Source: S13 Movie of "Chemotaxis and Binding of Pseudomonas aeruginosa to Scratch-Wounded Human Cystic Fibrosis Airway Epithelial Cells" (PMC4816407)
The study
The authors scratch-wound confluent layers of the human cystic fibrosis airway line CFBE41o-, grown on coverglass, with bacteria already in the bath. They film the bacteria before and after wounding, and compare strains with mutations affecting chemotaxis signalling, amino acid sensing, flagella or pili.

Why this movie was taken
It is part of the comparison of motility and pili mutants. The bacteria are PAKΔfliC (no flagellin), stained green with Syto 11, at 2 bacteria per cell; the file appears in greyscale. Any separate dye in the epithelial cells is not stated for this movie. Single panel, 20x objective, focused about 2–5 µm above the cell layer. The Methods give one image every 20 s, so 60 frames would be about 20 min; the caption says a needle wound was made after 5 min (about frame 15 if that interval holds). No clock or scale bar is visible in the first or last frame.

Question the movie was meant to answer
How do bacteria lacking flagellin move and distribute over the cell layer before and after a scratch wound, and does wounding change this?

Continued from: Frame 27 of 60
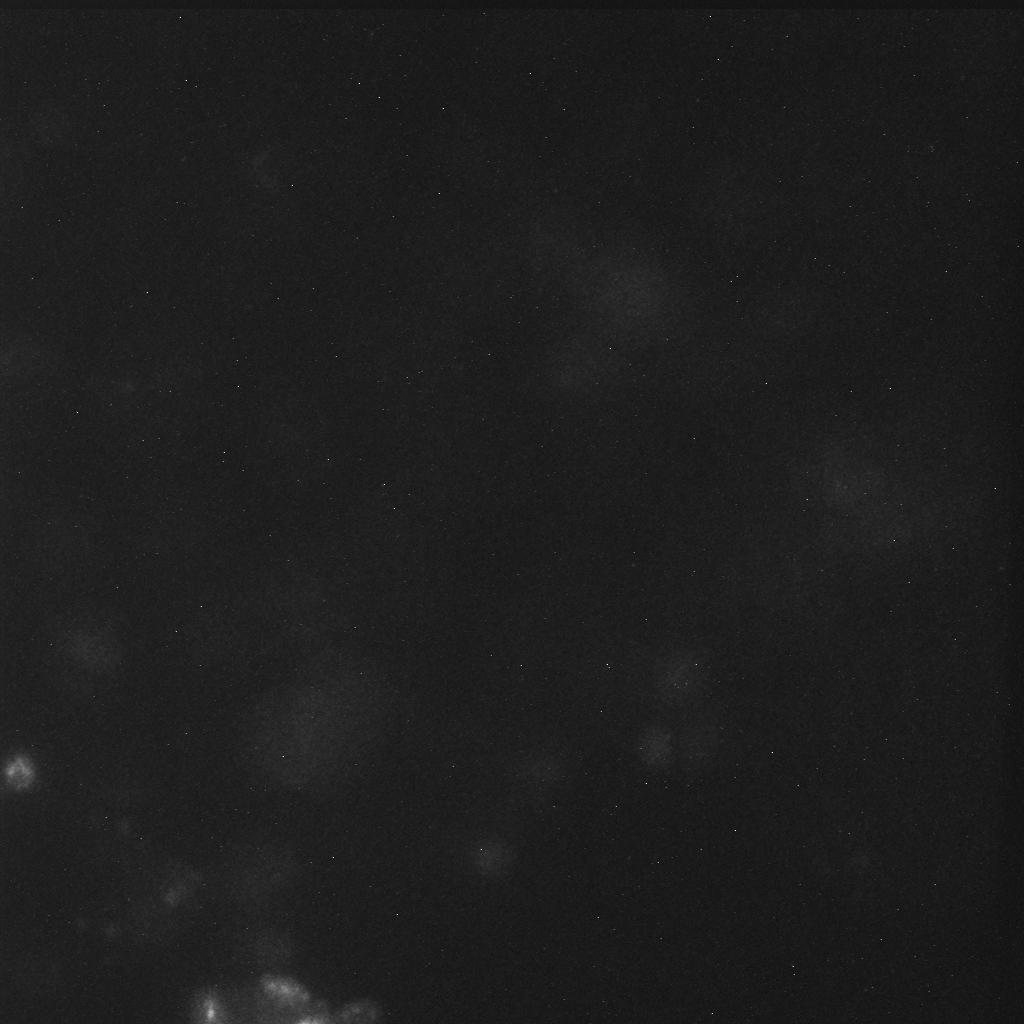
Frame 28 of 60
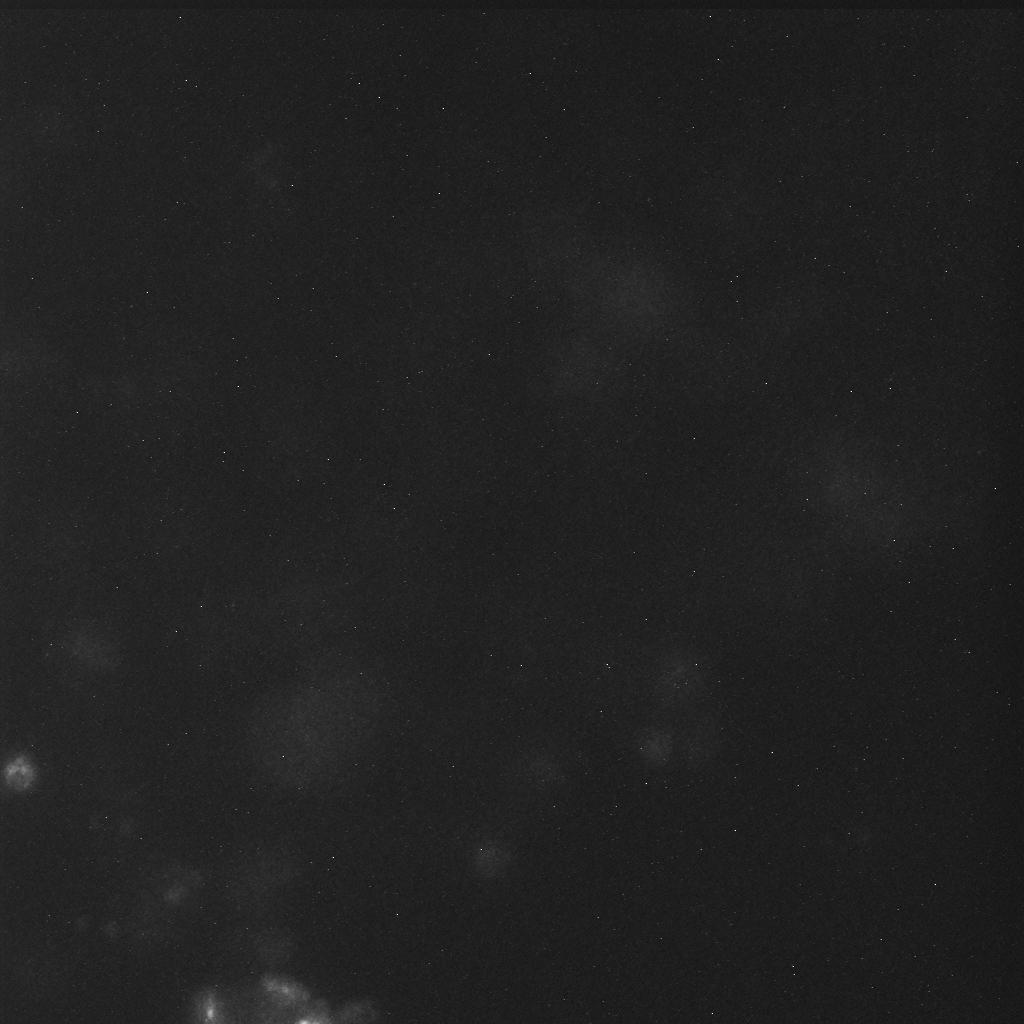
The injured epithelium barely changes over this interval, and there is still no sign of PAKΔfliC gathering at the damage. The epithelial nuclei and the mottled body keep their places, so the surviving layer shows no measurable movement. No bright particle crosses the field, so this pair of frames cannot show whether the flow has slowed or simply carried nothing through the focal plane. The many sharp pinpoints that stay exactly in place are probably camera hot pixels and should not be counted as attached bacteria.

In the torn clump, the outermost rounded cell softens and dims slightly while its brighter neighbours hold their positions. A small focal change or slight tilting of a loosely held cell could explain this, so it is not evidence of dye loss or cell death. Without flagellar filaments, the bacteria probably reach this tissue only by chance encounters, but faint or out-of-focus cells could be missed.

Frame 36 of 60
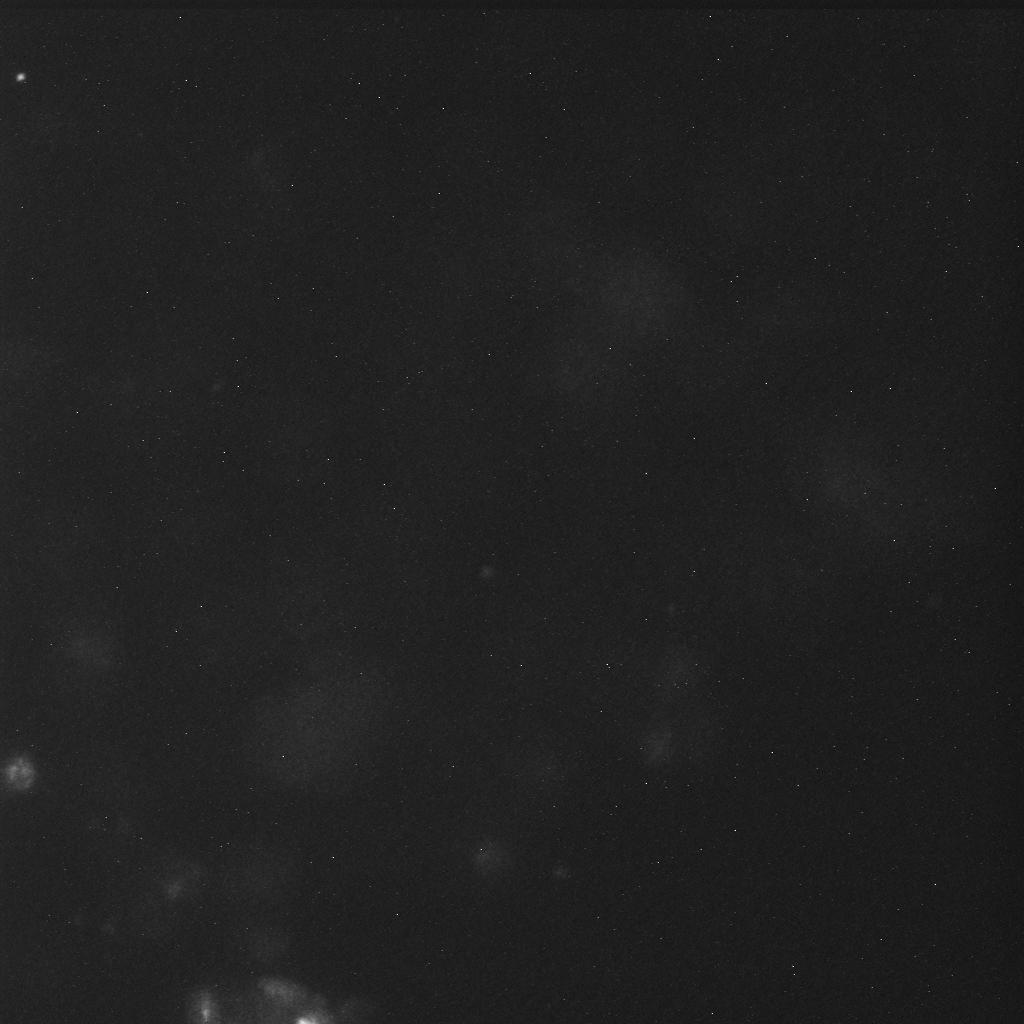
Fluid is still carrying PAKΔfliC and other stained material over the injured epithelium, with no sign of gathering at damage. The heading has returned to that of the pre-wound drift, so the needle's deflection of the flow was brief. A four-spotted group passes close to the fixed mottled body, travels about five nuclear widths per interval at nearly constant speed, and leaves the field without sticking. A blurred, grid-patterned object runs ahead of it on a similar heading at more than seven widths per interval. Farther away, a faint bacterium-sized particle advances only about one, again as layered flow predicts. The four spots may be bacteria stuck together, or one object multiplied by the optics that produce the grid.

Two fainter particles then move several widths in one interval, and two more enter view, so supply continues.

Sustained flow this long after needling, on the old heading, fits continuing convection or bath flow better than residual stirring. If focus rose at wounding, it would also sample faster fluid, so the present speeds need not mean a lasting acceleration. The torn clump changes little and no bacteria visibly collect there.

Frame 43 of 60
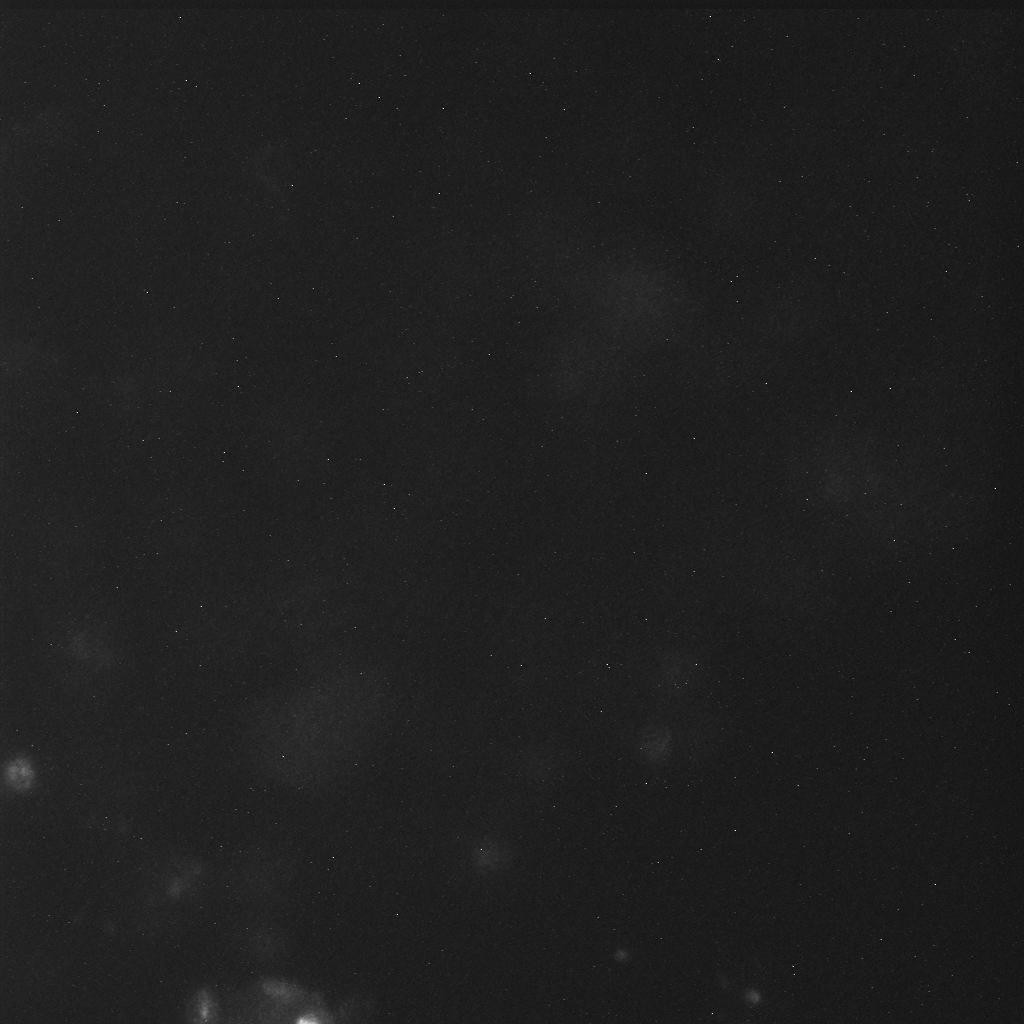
Layered flow keeps carrying PAKΔfliC past the injured epithelium on the pre-wound heading, and no bacterium visibly settles or sticks there. Two faint bacterium-sized particles in frame 36 can be followed in a nearly straight line through frames 39 and 41, each covering four to five nuclear widths per interval. One passes beside the blurred nuclei at the wound margin in frame 37 without stopping or turning. On the far side of the field a brighter one covers about three widths and then two, so neighbouring streams differ in speed. Steps this regular, on parallel courses, show passive transport rather than swimming and are far too fast for pilus-driven crawling. Frame 43 ends with two newcomers over the bare wound side, away from the torn clump.

The mottled body, blurred nuclei and torn clump hold their places, so the damaged tissue looks mechanically stable. No bacteria accumulate at the clump or along the margin, even though the injured cells have probably been leaking attractants for minutes. The epithelium remains out of focus, however, so dim bacteria attached to its surface could be missed.

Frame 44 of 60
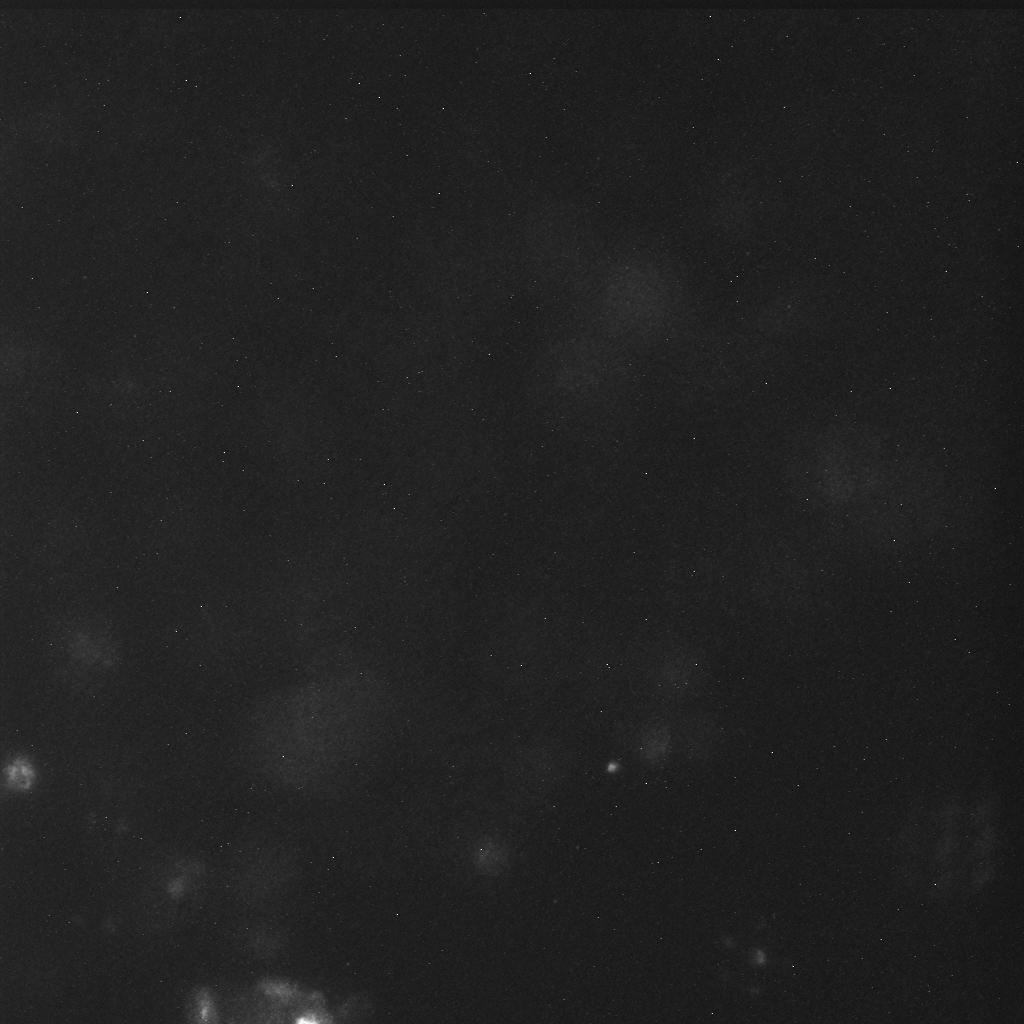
Fluid is probably still carrying suspended PAKΔfliC over the injured epithelium at unequal speeds. One particle near the field edge can be matched with some confidence, because a fainter companion keeps almost the same spacing beside it. It advances about one nuclear width while the epithelial nuclei and mottled body stay fixed, and further faint spots now surround it, so it may be a small bacterial aggregate or one object multiplied by the optics as it shifts in focus.

A brighter bacterium-sized particle appears beside a blurred nucleus. If it is the other particle from the previous frame, it moved about five widths on a nearly parallel course, away from the edge where the torn clump lies. That would again favour layered flow, but its change in brightness leaves the match uncertain. One exposure beside a nucleus does not show attachment.

A new grid-patterned blur enters, probably another body far out of focus. The torn clump holds its place without visible bacterial gathering.

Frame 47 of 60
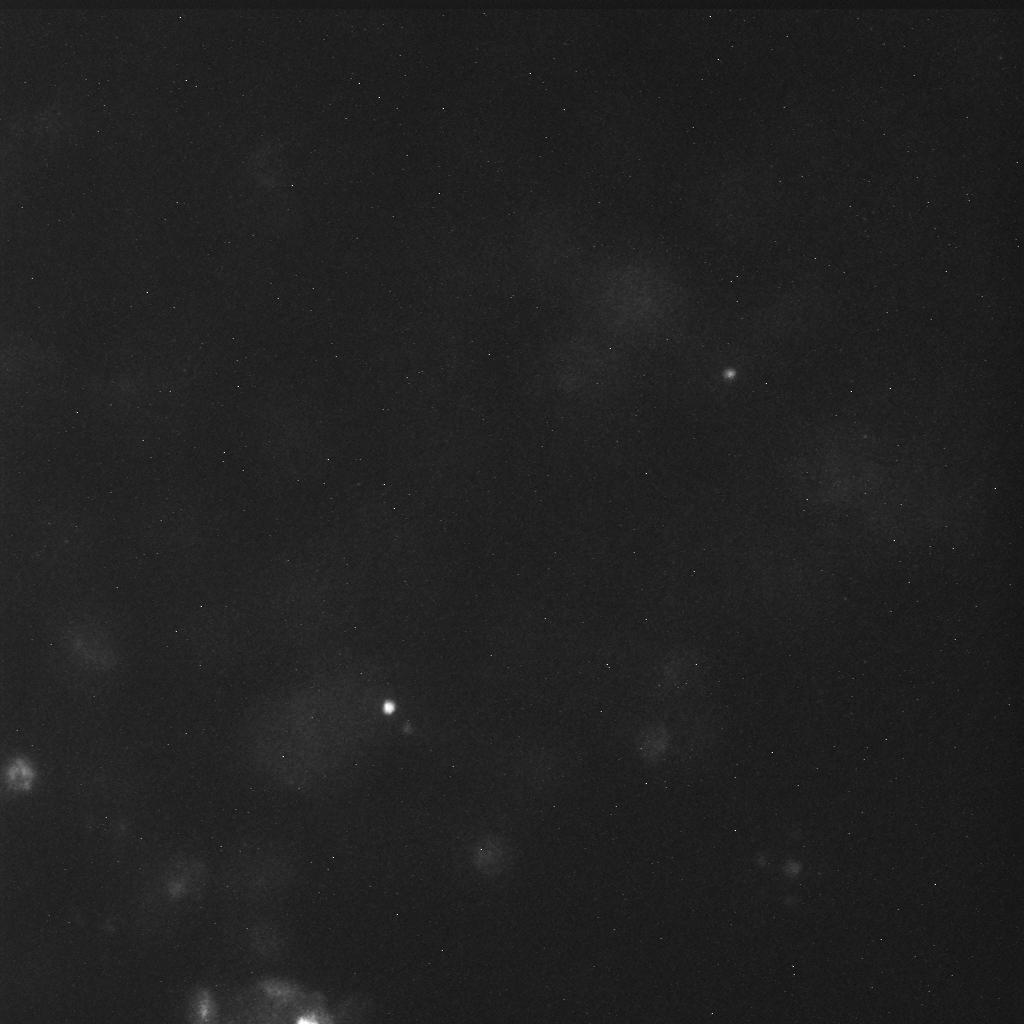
Flow is carrying PAKΔfliC and other stained material over the injured epithelium in one direction, and nothing is stopping at the damage. The bacterium-sized particle that lay beside a nucleus at the wound margin moves on nearly four nuclear widths per interval along a nearly straight path, so it was passing by rather than attached. The small group near the field edge, over the bare wound, keeps its companion spots in formation and advances just under one width each time. Steady, unequal speeds on a shared heading again support layered flow.

Another particle appears next to the torn clump in frame 45 and is carried away from it, brightening and covering more distance in the second step. It is probably rising into focus and into faster flow. It may be a bacterium or debris shed by the clump, or something that passed close to it. Its outline changes from elongated to round, as tumbling would produce. The clump and surviving nuclei stay put.

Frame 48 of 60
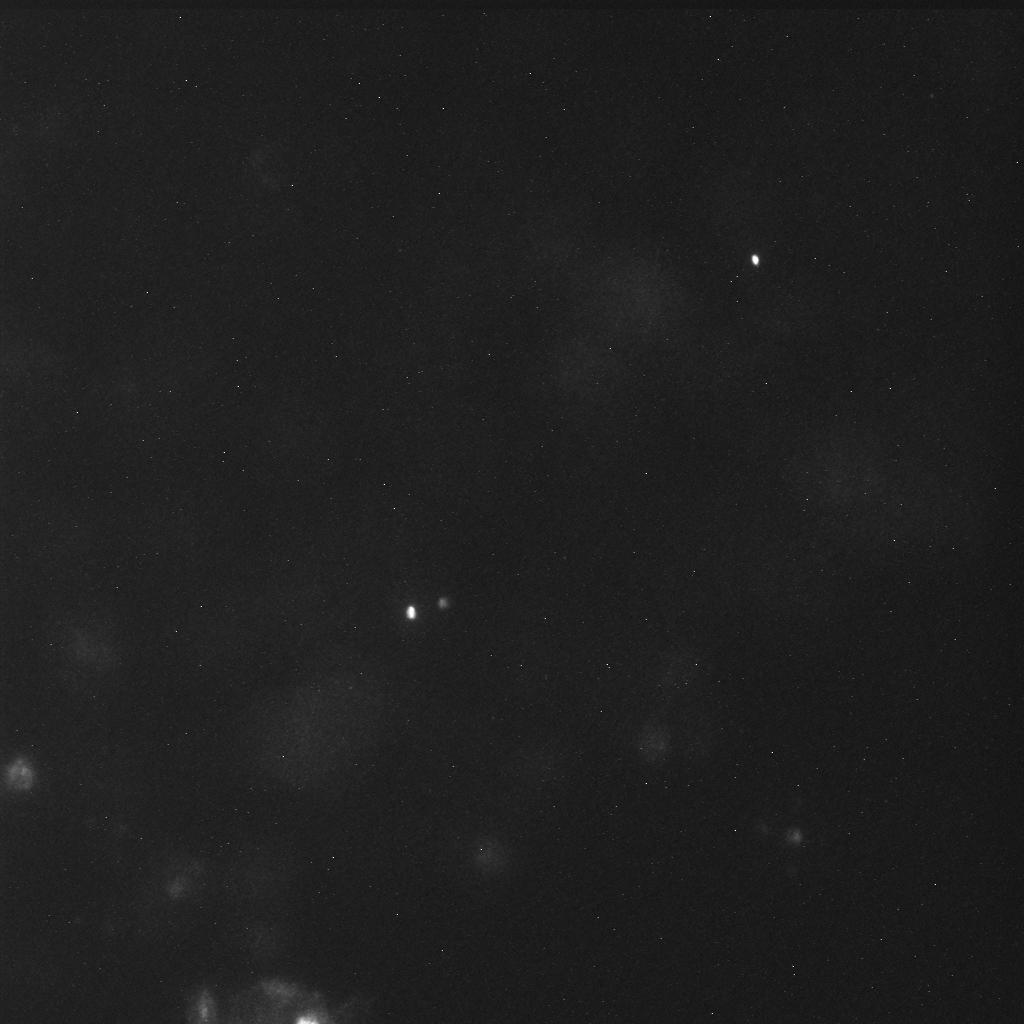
Flow keeps carrying PAKΔfliC and other stained material past the injured epithelium, and bodies close together in the image move at different speeds. The bright particle near the torn clump travels about two and a half nuclear widths farther away. A fainter companion that trailed it in frame 47 now lies ahead, having covered more than three if the match is right. That overtaking suggests two separate bodies at different heights, rather than a joined pair or one object doubled by the optics. The particle beyond the central nuclei covers about three and sharpens, so it has probably moved into focus. The small group still advances only about one.

If nuclei are roughly 10 µm wide and frames 20 s apart, the faster bodies move near 1.5 µm/s. In other work *P. aeruginosa* crawls on pili at averages of 5–13 nm/s on polymer surfaces and swims at 50 µm/s or more (PMC8291582), so neither fits. Their shared heading therefore points to passive transport. The bright particle lengthens again, consistent with tumbling. The clump and nuclei hold still, with no visible bacterial gathering.

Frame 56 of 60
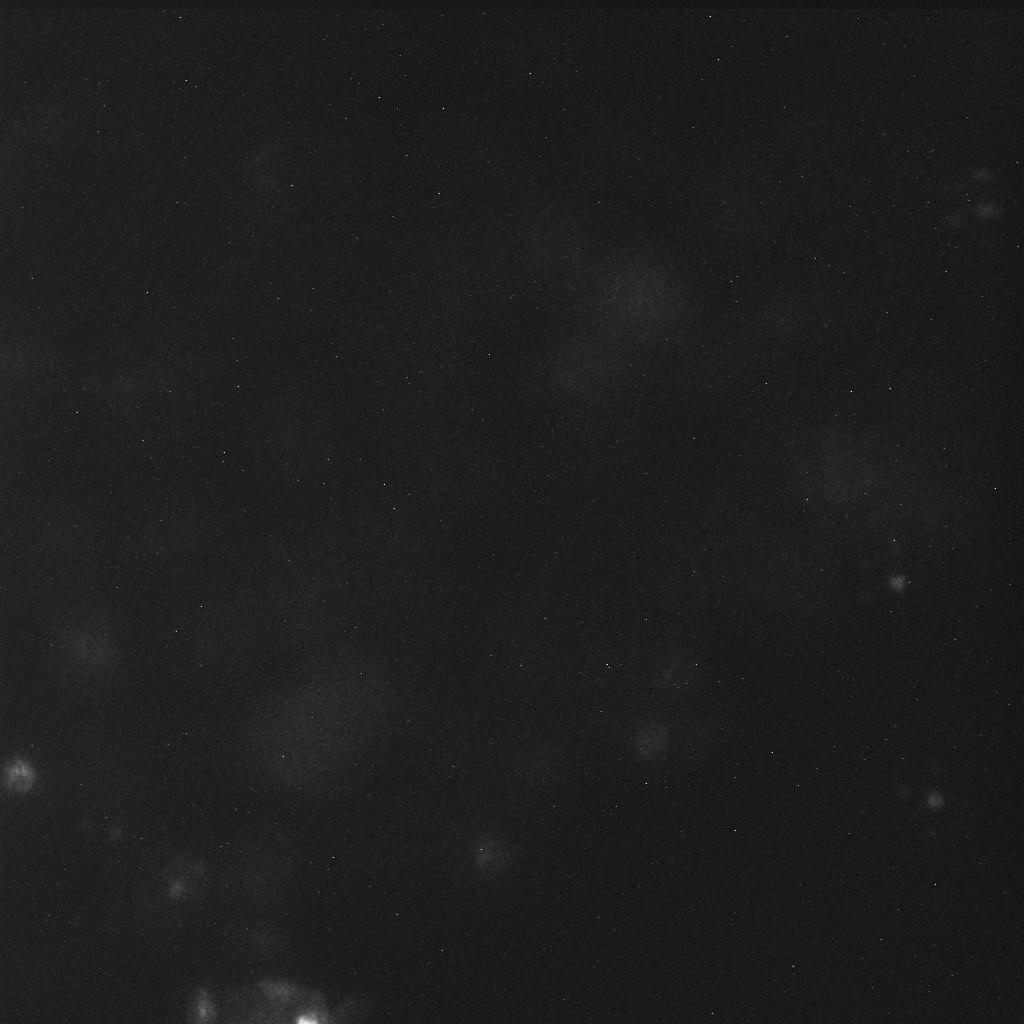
The suspended PAKΔfliC are still being carried past the injured epithelium on one heading at very different speeds. A grid-patterned body covers about eight nuclear widths per interval. The bright particle's companion holds nearly four as it comes into focus. The bright particle keeps to between two and three, fading in frames 52–53 and regaining its full brightness in frame 54, so it probably bobs or tumbles through focus rather than sinking away. Two fainter particles nearer the field edge advance only about one, so layered flow still explains transport without flagella.

I should correct one reading: satellite spots around those two slow particles come and go as they drift, so they are more likely optical copies than an aggregate.

One faint, multi-spotted particle first appears in frame 50, far from the torn clump. It advances about half a nuclear width along the flow, then stops and stays within a small fraction of a width through frame 56. This looks like a bacterium arriving and attaching, perhaps by pili, though settling into nearly still fluid cannot be excluded. The clump and surviving nuclei hold their places, with no visible gathering at damage.

